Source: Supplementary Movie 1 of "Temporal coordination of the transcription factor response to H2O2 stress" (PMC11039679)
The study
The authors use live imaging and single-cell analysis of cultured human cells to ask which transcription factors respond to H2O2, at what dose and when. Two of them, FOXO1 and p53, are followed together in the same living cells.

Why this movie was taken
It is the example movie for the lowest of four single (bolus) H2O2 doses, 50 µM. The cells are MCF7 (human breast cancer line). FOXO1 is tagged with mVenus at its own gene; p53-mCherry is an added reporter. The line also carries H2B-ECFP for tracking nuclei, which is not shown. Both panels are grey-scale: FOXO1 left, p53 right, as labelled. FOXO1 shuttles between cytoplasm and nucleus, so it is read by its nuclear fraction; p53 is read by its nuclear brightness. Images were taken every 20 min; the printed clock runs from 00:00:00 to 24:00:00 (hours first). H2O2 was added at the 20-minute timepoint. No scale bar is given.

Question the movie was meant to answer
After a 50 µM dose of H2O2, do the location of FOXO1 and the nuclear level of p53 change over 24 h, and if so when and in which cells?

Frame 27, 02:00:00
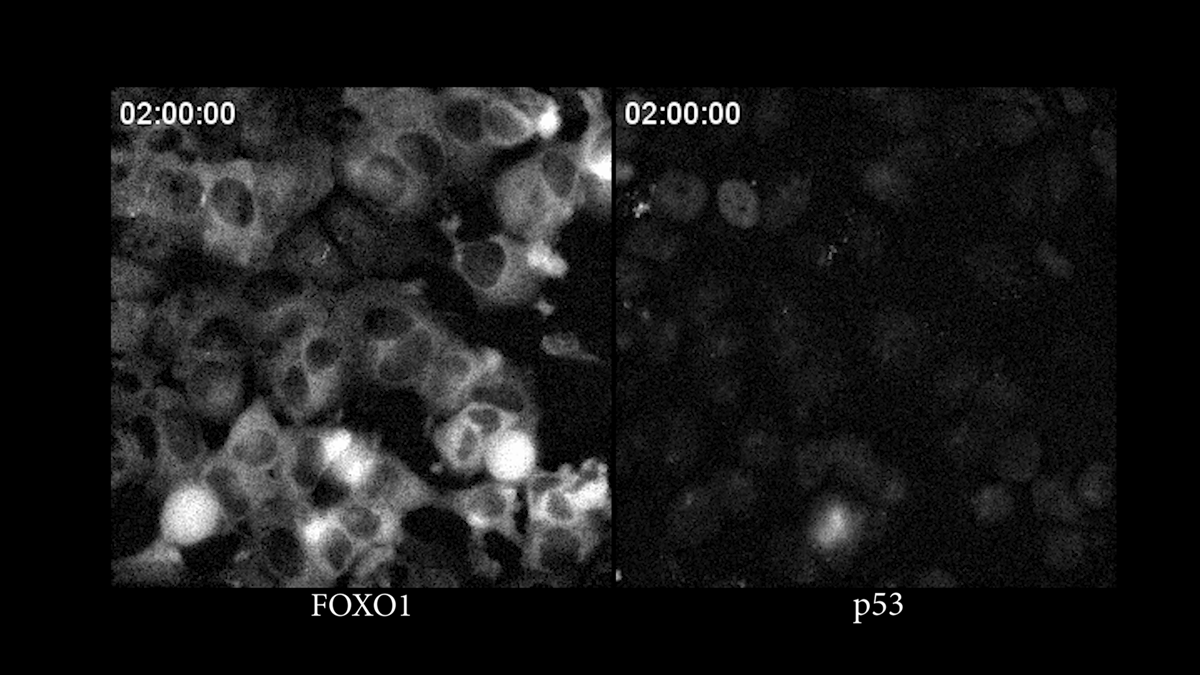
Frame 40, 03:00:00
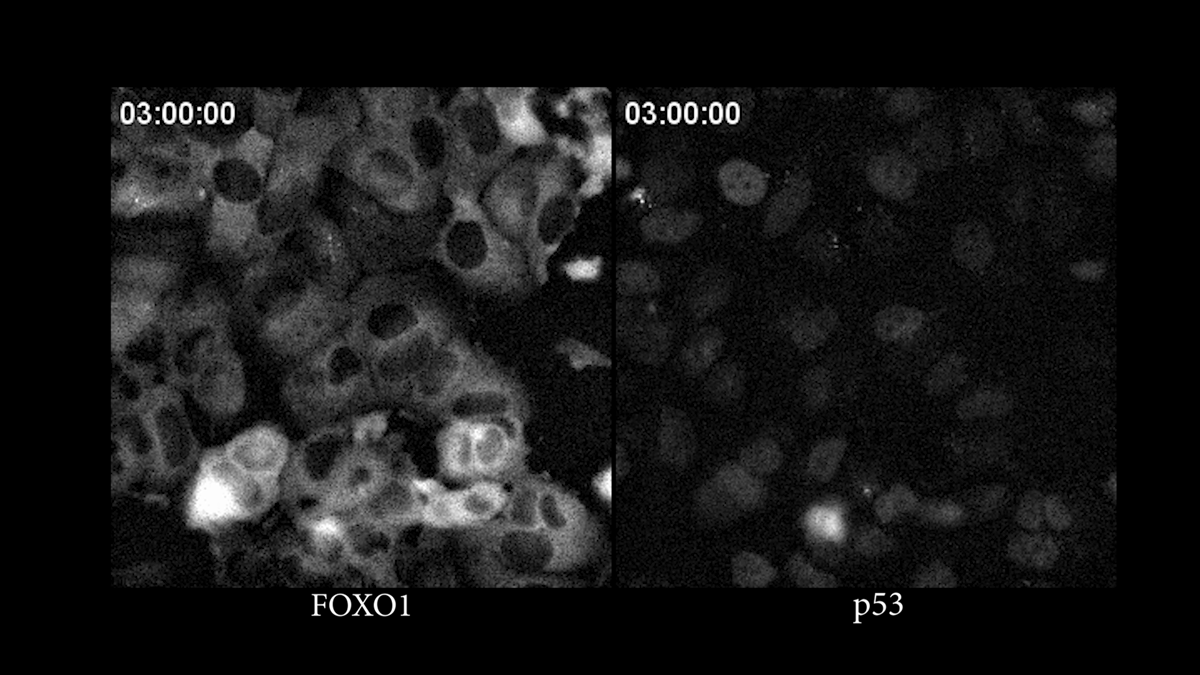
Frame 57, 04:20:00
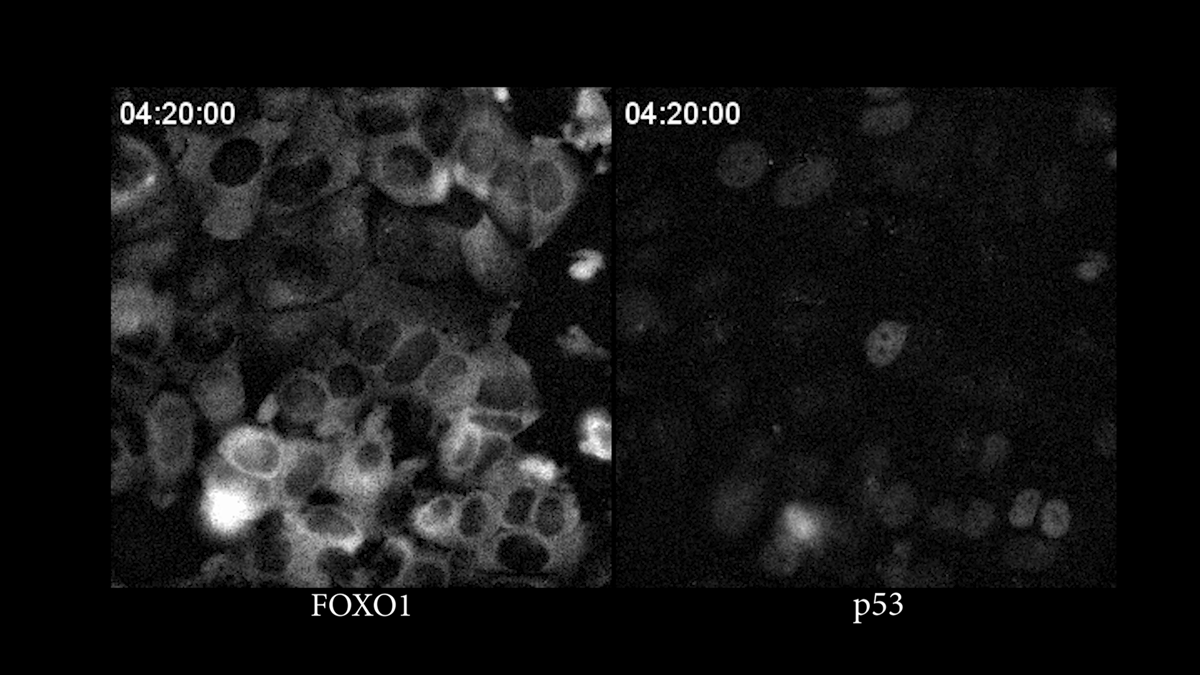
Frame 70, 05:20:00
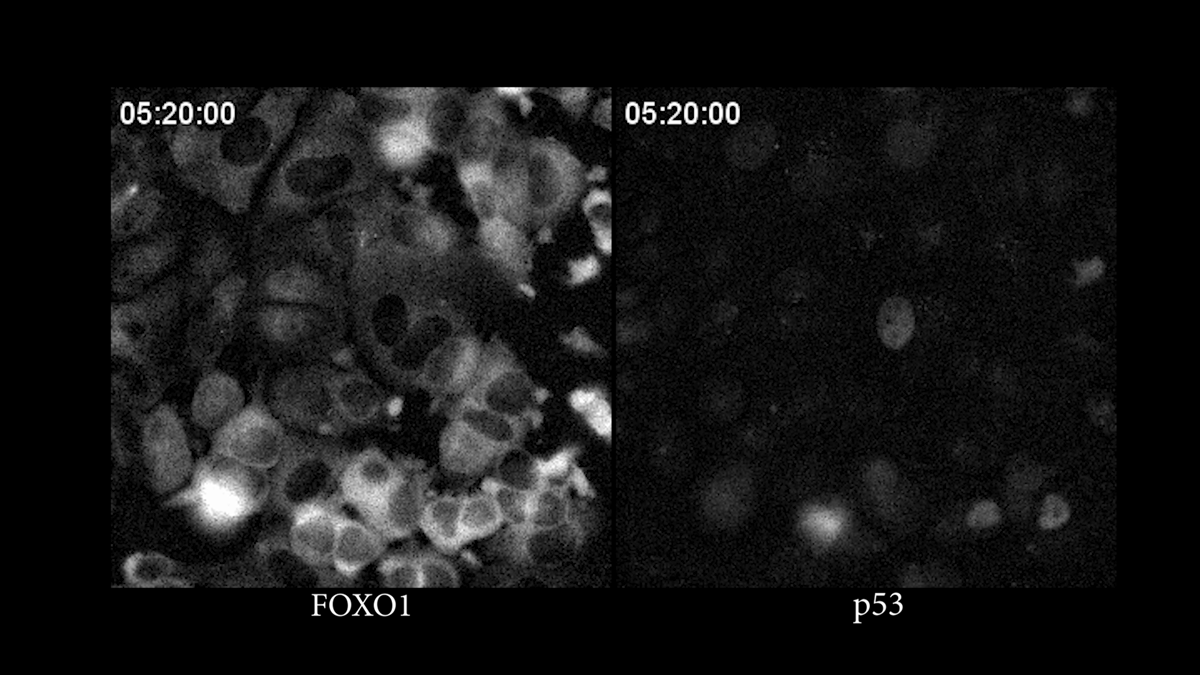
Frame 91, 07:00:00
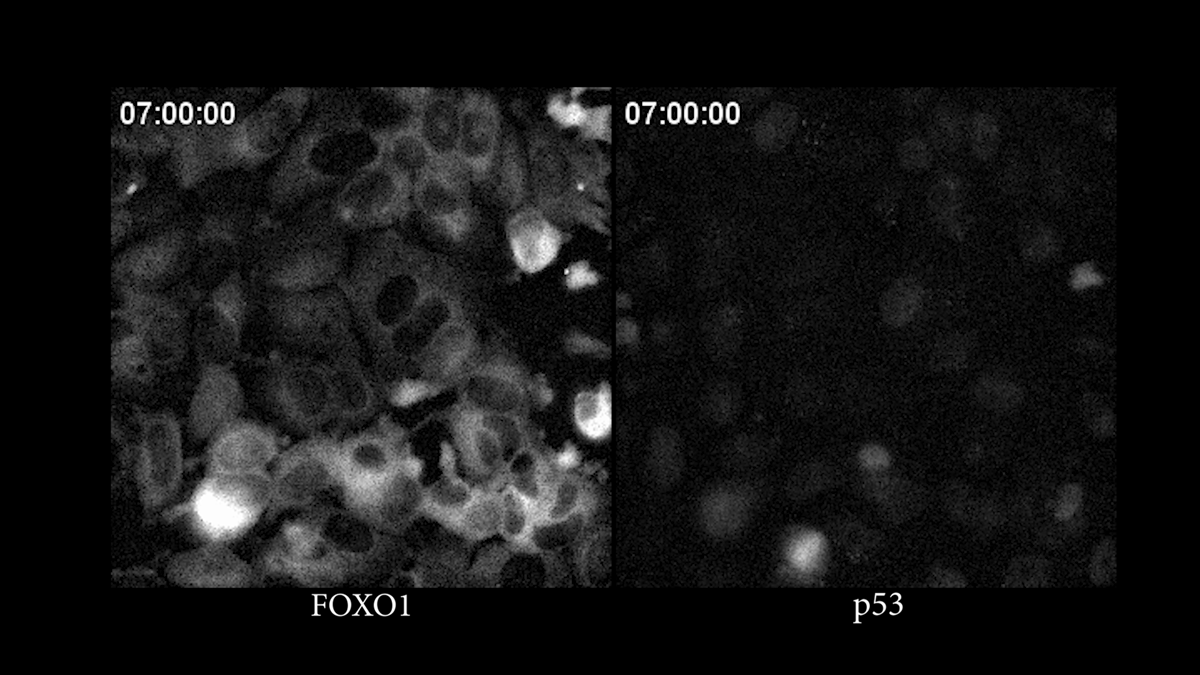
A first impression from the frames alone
Two nuclei that seem to share one cytoplasm carry very different p53 levels. Seen: two adjacent nuclei stay together from the start and, from about 06:40:00 to 09:40:00, are two dark FOXO1-excluding ovals in one continuous flat cytoplasm with no visible border. From 03:20:00 to 06:00:00 the p53-bright oval matches only the upper-left one, while its partner stays p53-poor. Established: both nuclei of a binucleate cell draw on one cytoplasmic protein pool, while ATM/Chk2 damage signalling begins at local DNA lesions. Inference: if this is one cell, p53 stabilisation is partly decided nucleus by nucleus, with local damage or retention outweighing the shared supply. A hidden border between two cells is the main alternative.

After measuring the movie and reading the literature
Two touching nuclei, p53 pulses out of step
After a mild peroxide dose, two touching nuclei that look as if they sit in one human cell switch on the stress protein p53 at different times, but the film cannot prove that they really share one cell.

The decisive test, a membrane marker or cytoplasmic photobleaching, cannot be run on this file. So I can say what two nuclei do, not whether they share a cell. This is one pair, in 1 of 4 movies.

After 50 µM H2O2 only the upper-left nucleus (A) fills with p53. Its signal above local background reaches 48.6 at 4:20 and is back to 4.7 by 8:00, while its partner (B) never exceeds 4.6. From 4:00 to 6:00 A lies 18-25 SD above nearby discs in 7 of 7 frames. B is within 1.5 SD in 5 of 7, reaching 4.1 at most. B is not simply out of focus: its FOXO1-free outline is sharp at 5:40-6:40. The first reader's observation is confirmed.

The pair does more than was reported. A rises weakly twice more, near 11 h and 15 h. From 16 h B takes over, reaching 69.8 at 19:20 as A fades. Keeping identities needs steps of 4-11 px per frame at the crossing; a swap needs 31-48 px. The fit started from hand positions, so this supports the track without proving it. If right, B carries a working reporter and was near background for about 15 h.

For one cell: a common rim at the start, and no dark seam in 8 of 8 frames even when far apart (0.82-0.86, against 0.47-0.71 at a visible border). From 15:40 to 17:40 both lose FOXO1 exclusion while 3 of 3 neighbours keep it. Against: B has more nuclear FOXO1 than A in 11 of 11 late frames, and mostly from 8 to 13 h too. B barely echoes A's large pulse. Separate cells can look nearly seamless here, and another close pair is bright together and then splits. I put one binucleate cell at about 48% and two apposed cells at about 47%. Local damage or retention is untested.

The other three movies gave no secure binucleate pair. The source paper describes p53 oscillation at this dose; Fig. 2 and Supplementary Figs 2 and 5 plot single cells or averages, never paired nuclei.

The nearest published result I opened is unequal p21 between compartments of multinucleate RPE1 cells. Damage foci in sister nuclei of binucleate cells are instead correlated. Alternating p53 pulses in one cytoplasm would be new, but if a border appears, this becomes ordinary cell-to-cell p53 variability.

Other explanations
1) Two closely apposed or overlapping cells, perhaps sisters, each pulsing on its own (about 47%). For: discordant close neighbours occur elsewhere in this field; one lower-right pair is bright together at 3-5 h, then one goes dark while the other stays bright. Neighbours at 17-20 h can look almost seamless by eye. FOXO1 differs between A and B. Cell-to-cell p53 variation is plotted in Fig. 2b. Against: no seam in 8 of 8 frames scored.
2) Partner out of focus (about 3%). Against: B's FOXO1 edge is sharp at 5:40-6:40 with p53 at cytoplasmic level, and without optical sectioning a bright nucleus would blur, not vanish.
3) Partner lacks the added reporter (about 2%; possible only if these are two cells). Against: B later reaches 69.8, and a swap at the crossing would need 31-48 px jumps.
4) Panel misregistration, saturation or bleed-through: rejected. The clocks fix the offset, A's p53 outline matches A's FOXO1 shadow, and the values are unsaturated.

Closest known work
Nearest, opened: PMC8035210 (passages read). Live RPE1 cells made multinucleate by CENP-E inhibition accumulate p21-GFP at different rates and amounts in different nuclear compartments (n = 3 cells). Same: unequal stress-response protein between nuclei of one cell. Left as new, if this is one cell: p53 itself, after H2O2, with pulses that alternate between nuclei.
PMC13486072 (passages read): sister nuclei of binucleate U2OS cells after 2 Gy have positively correlated 53BP1 and γH2AX foci, with residual variation within cells. No p53 comparison in the passages read; the correlation argues mildly against strong discordance.
PMC11965341 (abstract only): p53 oscillations vary between single cells; this covers the two-cell reading.
PMC8360590 (abstract only): model of nuclear autonomy of an oscillator in a common cytoplasm (Neurospora).
PMC11039679: source paper, opened; p53 oscillation at 50 µM, one trace per cell.

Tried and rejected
Automatic refinement of centres on FOXO1 minima drifted to dark background, so hand centres were used for FOXO1. FOXO1 synchrony as proof of one cytoplasm was rejected: it holds at 15:40-17:40 against 3 of 3 neighbours, but B is above A in 11 of 11 frames and they differ for hours before. My earlier statement that neighbours were dark throughout was too strong; one is at 0.79-0.89 at 14:20-14:40. An identity swap at the crossing was tested and is unlikely. A count of p53-bright nuclei was contaminated by the printed clock and is not used. The seam score is supportive only. Focus and misregistration were rejected.

